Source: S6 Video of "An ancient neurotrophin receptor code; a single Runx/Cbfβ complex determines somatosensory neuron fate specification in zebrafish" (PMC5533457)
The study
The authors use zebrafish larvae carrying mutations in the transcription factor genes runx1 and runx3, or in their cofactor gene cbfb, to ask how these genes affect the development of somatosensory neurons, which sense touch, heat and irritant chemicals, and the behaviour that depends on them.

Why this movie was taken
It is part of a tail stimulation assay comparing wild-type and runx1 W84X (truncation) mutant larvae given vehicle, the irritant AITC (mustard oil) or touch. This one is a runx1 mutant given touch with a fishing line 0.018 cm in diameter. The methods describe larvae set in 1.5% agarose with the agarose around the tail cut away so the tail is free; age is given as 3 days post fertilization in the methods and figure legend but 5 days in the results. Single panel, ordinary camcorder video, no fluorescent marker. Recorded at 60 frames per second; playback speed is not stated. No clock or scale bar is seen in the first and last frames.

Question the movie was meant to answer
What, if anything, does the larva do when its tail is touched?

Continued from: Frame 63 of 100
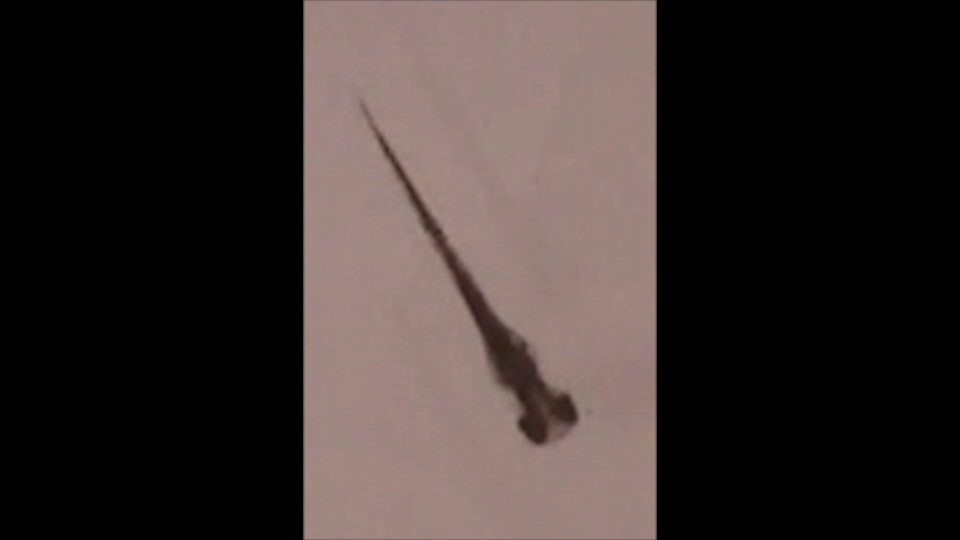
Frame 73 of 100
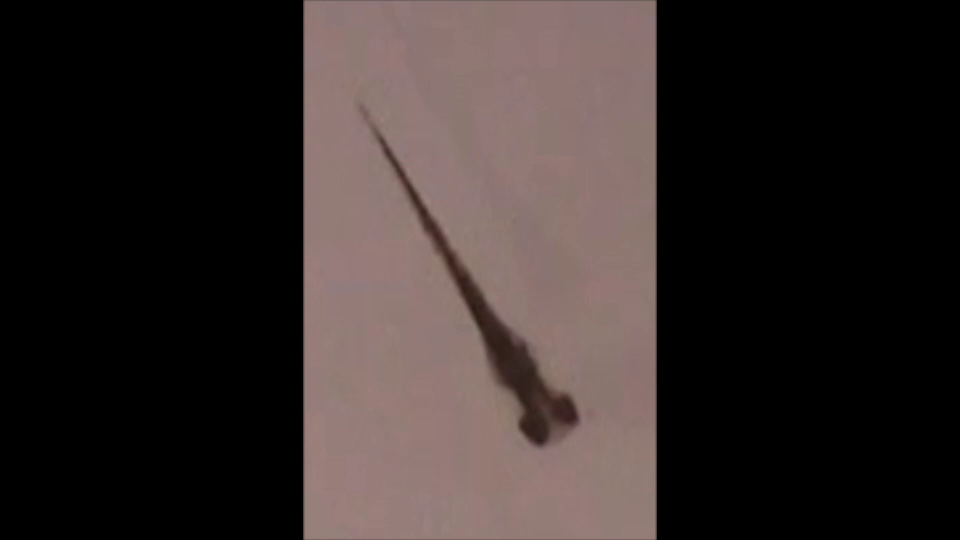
The larva stays at rest, with no visible movement of its tail, trunk or head, so its swimming circuit remains quiet. The straight, sharp tail has now held for 23 frames since the burst ended, about 0.38 seconds at true camera speed and more than twice as long as the burst. This further supports a single, self-limiting bout in this runx1 mutant.

The light does change: from about frame 66 the scene darkens, first around the tail and then over the head, and by frame 73 it is down by roughly 7 to 10 percent. The uneven spread suggests a passing shadow, perhaps the experimenter's hand, more than a camera setting. If it reached the eyes, so small a dimming has not made the larva move so far.

Because the line is out of view, this period otherwise tests only whether activity persists or restarts by itself, and it visibly does neither. The stillness cannot separate a circuit that has fully recovered from one that is temporarily less excitable, or show whether the touch neurons have adapted. A second touch would be needed to tell these apart.

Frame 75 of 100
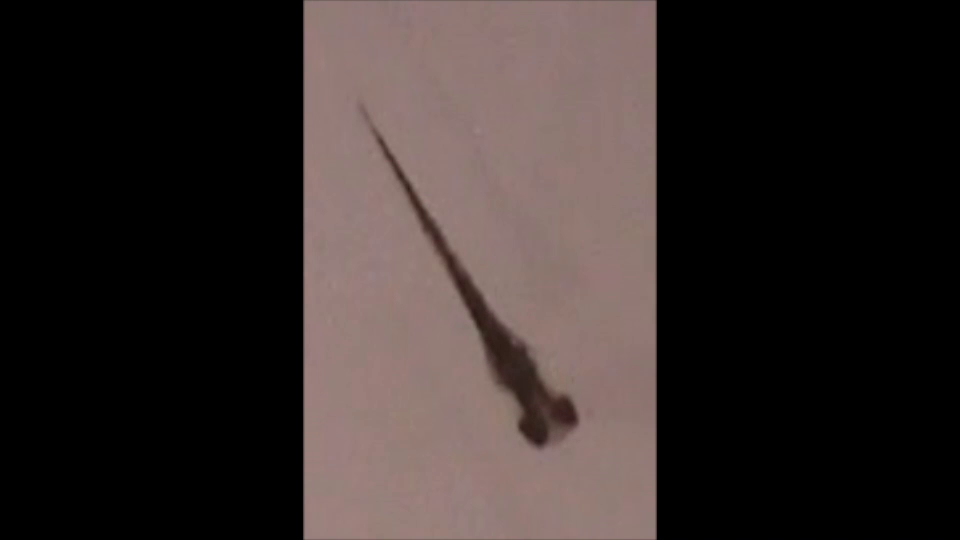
The larva stays at rest: its tail, trunk and head keep the same straight, sharp outline through frames 74 and 75. Axial muscle on both sides is therefore producing no visible bend, 25 frames (about 0.42 seconds at true camera speed) after the tail straightened. The scene is still several percent darker than before, so any shadow over the larva has not triggered swimming either.

These two frames add little beyond extending the quiet period. They still fit a touch response in this runx1 mutant that ended as a single bout, with no sign of spontaneous swimming. Activity in sensory or spinal neurons too weak to move the tail would not show in this view, so stillness means no effective motor output rather than a silent nervous system.

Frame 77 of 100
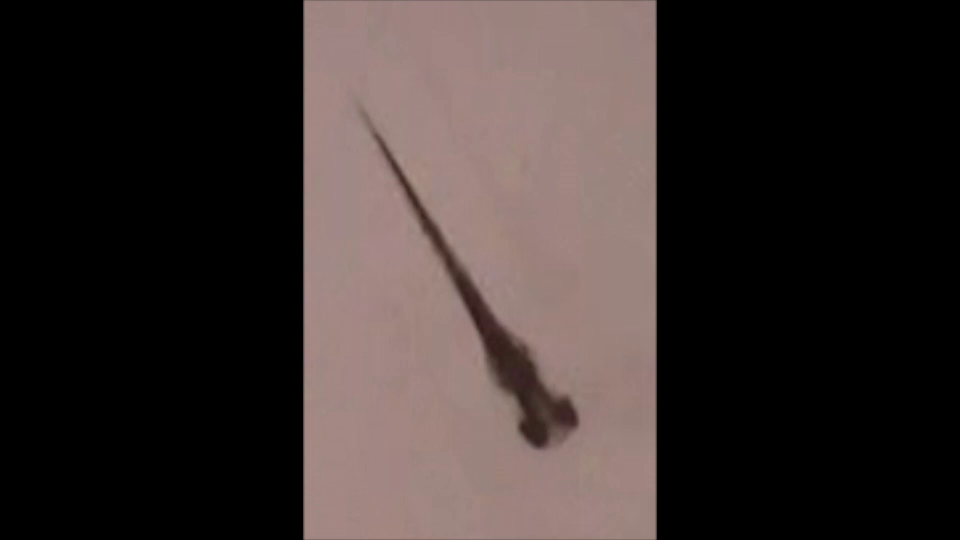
The larva stays at rest, with its tail, trunk and head holding the same line through frames 76 and 77. The light returns to its earlier level over these two frames, so the dimming was brief, and neither its onset nor its end has produced a visible bend. The faint softening of the tail tip comes with a similar softening of the eyes and trunk, so it is probably refocusing or compression rather than a weak tail beat.

The quiet period has now reached 27 frames, about 0.45 seconds at true camera speed and roughly three times the length of the burst. This adds little beyond further support for a single touch-evoked bout in this runx1 mutant, with no rebound swimming. In other larvae, spontaneous bouts can be separated by seconds and replies to a change in light can be slow, so stillness over so short a time is not evidence of a motor or visual defect.

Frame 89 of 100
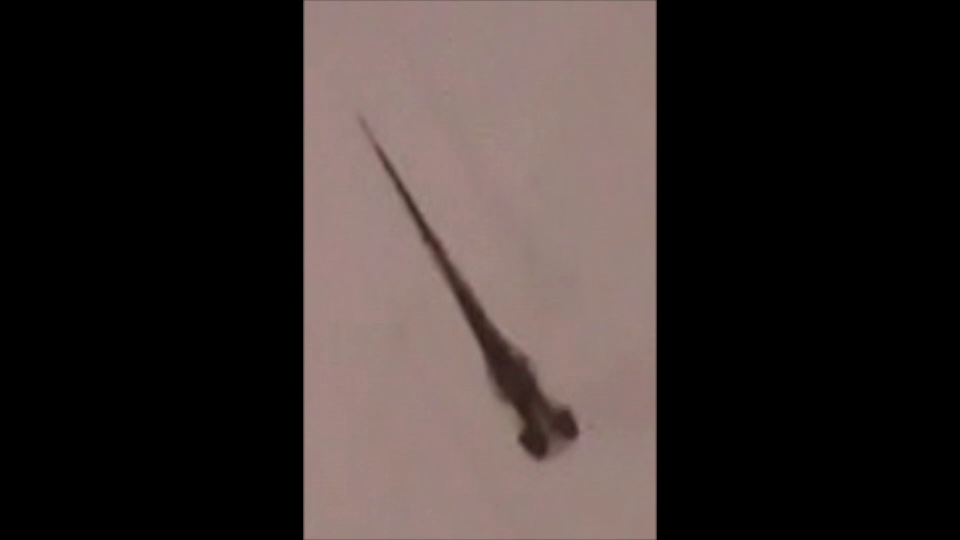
The larva stays at rest, with no bend or tail beat, so its motor circuits still produce no visible output. Its whole body shifts slightly in the direction of the head, mostly before frame 83, but head, trunk and tail move together and the tail stays straight. Forward swimming would need waves of left-right muscle contraction along the tail, and none appears, so the dish or camera probably moved rather than the animal.

If the dish was nudged, this would also be a weak vibration or water-flow stimulus to the inner ear and lateral line. The larva does not visibly respond to it, but a camera movement would provide no such stimulus, so this is not a test of those senses.

The quiet period is now 39 frames, about 0.65 seconds at true camera speed and over four times the burst. This runx1 mutant's response to touch still looks like one completed bout.

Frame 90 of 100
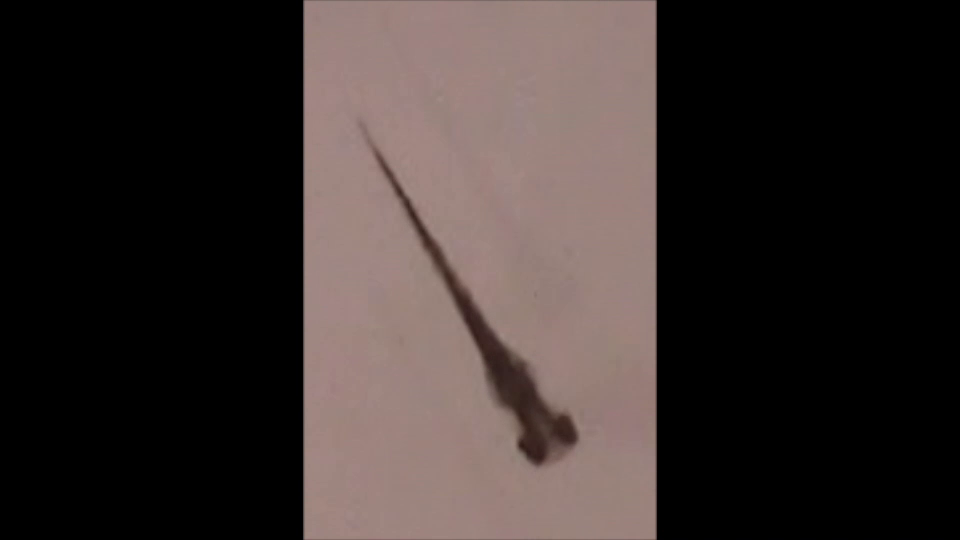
The larva stays at rest, with no sign of axial muscle contraction. Its eyes, trunk and tail tip all shift together by about 1.5% of body length, roughly in the direction of the head, while the tail keeps its straight line. Swimming would bend the tail relative to the head, and a twitch against the agarose would move one part more than another. A body displaced as one unit therefore points again to movement of the dish or camera. This step is several times larger than the slow drift before it, and falls between frames 88 and 90, because frame 89 only repeats frame 88.

If the dish itself moved, the larva may have received a brief jolt through the inner ear or the lateral line on its free tail, but one frame leaves almost no time for a reply. The next frames could show a delayed bend; for now, the reading of one completed touch-evoked bout in this runx1 mutant is unchanged.

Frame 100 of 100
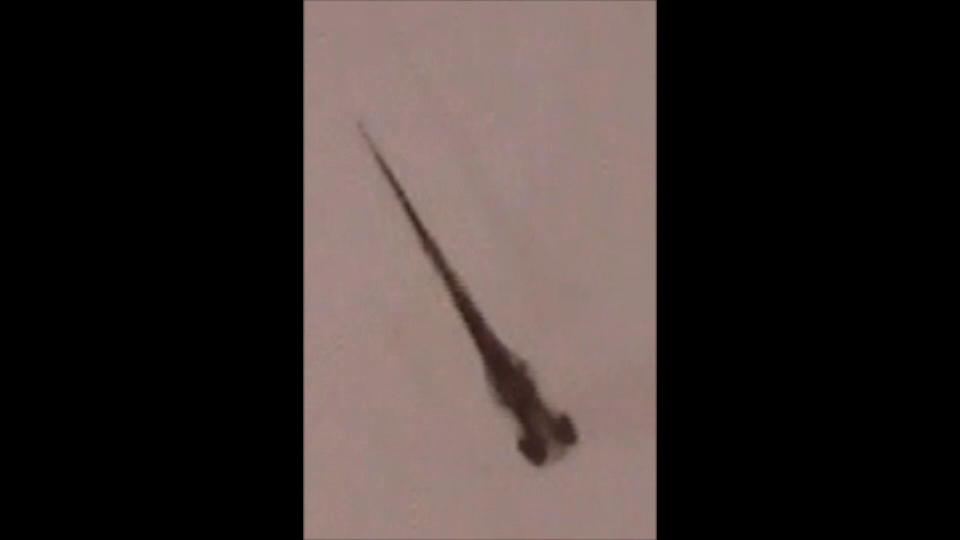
The larva stays at rest to the end of the movie, with eyes, trunk and tail tip holding their positions relative to one another and no bend in the tail. The delayed reply that frame 90 left open does not appear within ten frames, about 0.17 seconds at true camera speed. If the dish was jolted, any inner ear or lateral line input was too weak to trigger swimming in that time. The toothed edges on the tail and trunk in the last frame are probably video interlacing, not muscle tremor.

The quiet period now reaches 50 frames, about 0.83 seconds and over five times the burst. Across the movie, this runx1 mutant answered firm touch with one bout of alternating tail beats and then stopped, so at least some touch neurons, the spinal rhythm circuit and axial muscle work without full-length Runx1. One larva cannot exclude a raised touch threshold, and this says nothing about its response to AITC, which depends on other sensory channels and probably partly different neurons.

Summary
The larva turns touch on its free tail into swimming. Normally, Rohon-Beard and dorsal root ganglion neurons in the skin excite spinal and hindbrain neurons, which drive axial muscle on the two sides in turn. Times here assume 60 frames per second, because playback speed is not stated. Several frames repeat a neighbour (34, 35 and 38, for example), so longer times are approximate, but frames 39 to 50 are all different.

The larva rested with a straight tail through frame 40 (0 to 0.65 s), even when the line probably brushed its flank at frames 30 and 33 to 37. Two frames after the line overlapped the tail at frame 39, the tail bent away (frame 41, about 0.67 s), then beat from side to side, blurred by speed, through frame 47, with an S-shaped body at frame 46. The beats shrank at frames 48 and 49, and the tail was straight by frame 50, about 0.15 s after the first bend. The larva then stayed still to frame 100 (about 0.83 s), including through a brief dimming of the light by up to about 10% (frames 66 to 76). Later shifts moved the whole body as one unit, and the background shading with it, so dish or camera movement is more likely than swimming.

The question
When its tail is touched, this runx1 mutant swims: it makes one brief bout of fast, alternating tail beats and returns to rest. For this larva the movie answers clearly. Frames 39 to 41 show the firmer contact and first bend, frames 42 to 47 the reversals, frames 48 to 50 the ending, and frames 50 to 100 the quiet afterward. The reversals while the line barely moves rule out simple passive pushing.

The movie answers only partly whether touch sensing is normal. In the paper's companion clip (S5 Video), a wild-type larva also stayed still while the line lay at the edge of its flank, and also bent away two frames after the line first overlapped it. The mutant's reply therefore looks similar in onset and direction, but contact force is unknown and this is one larva of each kind. The movie does not address AITC sensitivity, though a working touch response makes general motor failure a poor explanation for any loss of it.

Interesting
1. The larva ignored probable light contacts (frames 30 and 33 to 37) but answered a firmer one. This could reflect a normal force threshold, a raised threshold in the mutant, or a line passing above the skin. The wild-type larva in S5 Video behaved alike, which favours a normal threshold or a line above the skin. Confidence is low. Remnants in frames 1 to 4 also hint at an earlier tail bend before the clip, so some habituation is possible. Calibrated filaments, a side view and untouched siblings would separate these, with calcium imaging of Rohon-Beard neurons showing whether they fired.

2. The first visible bend went away from the line, followed by beats of at least 20 to 30 per second. In other zebrafish, needle touch or stimulating several Rohon-Beard neurons turns the body away from the stimulus, while stimulating a single neuron usually turns it toward the stimulus (PMC4904276). The mutant's touch may therefore have recruited several neurons, with crossed escape and spinal rhythm circuits working without full-length Runx1. Confidence is moderate for alternation, but low for first direction and rate, since the camera undersamples. Filming at 500 to 1,000 frames per second and touching each side would test it.

3. The bout ended within about 0.15 s, with no visible rebound. The wild-type larva in S5 Video beat for about 12 frames and then relaxed slowly from a held bend, so its response lasted longer, but its touch was nearer the trunk and the line stayed longer on or near it. Brief sensory drive, rapid decay of spinal excitation, touch position or the mutation could explain the difference. Confidence is high that it stopped, low on why. Repeated touches at matched positions, compared with wild type, and motor nerve recordings could tell.

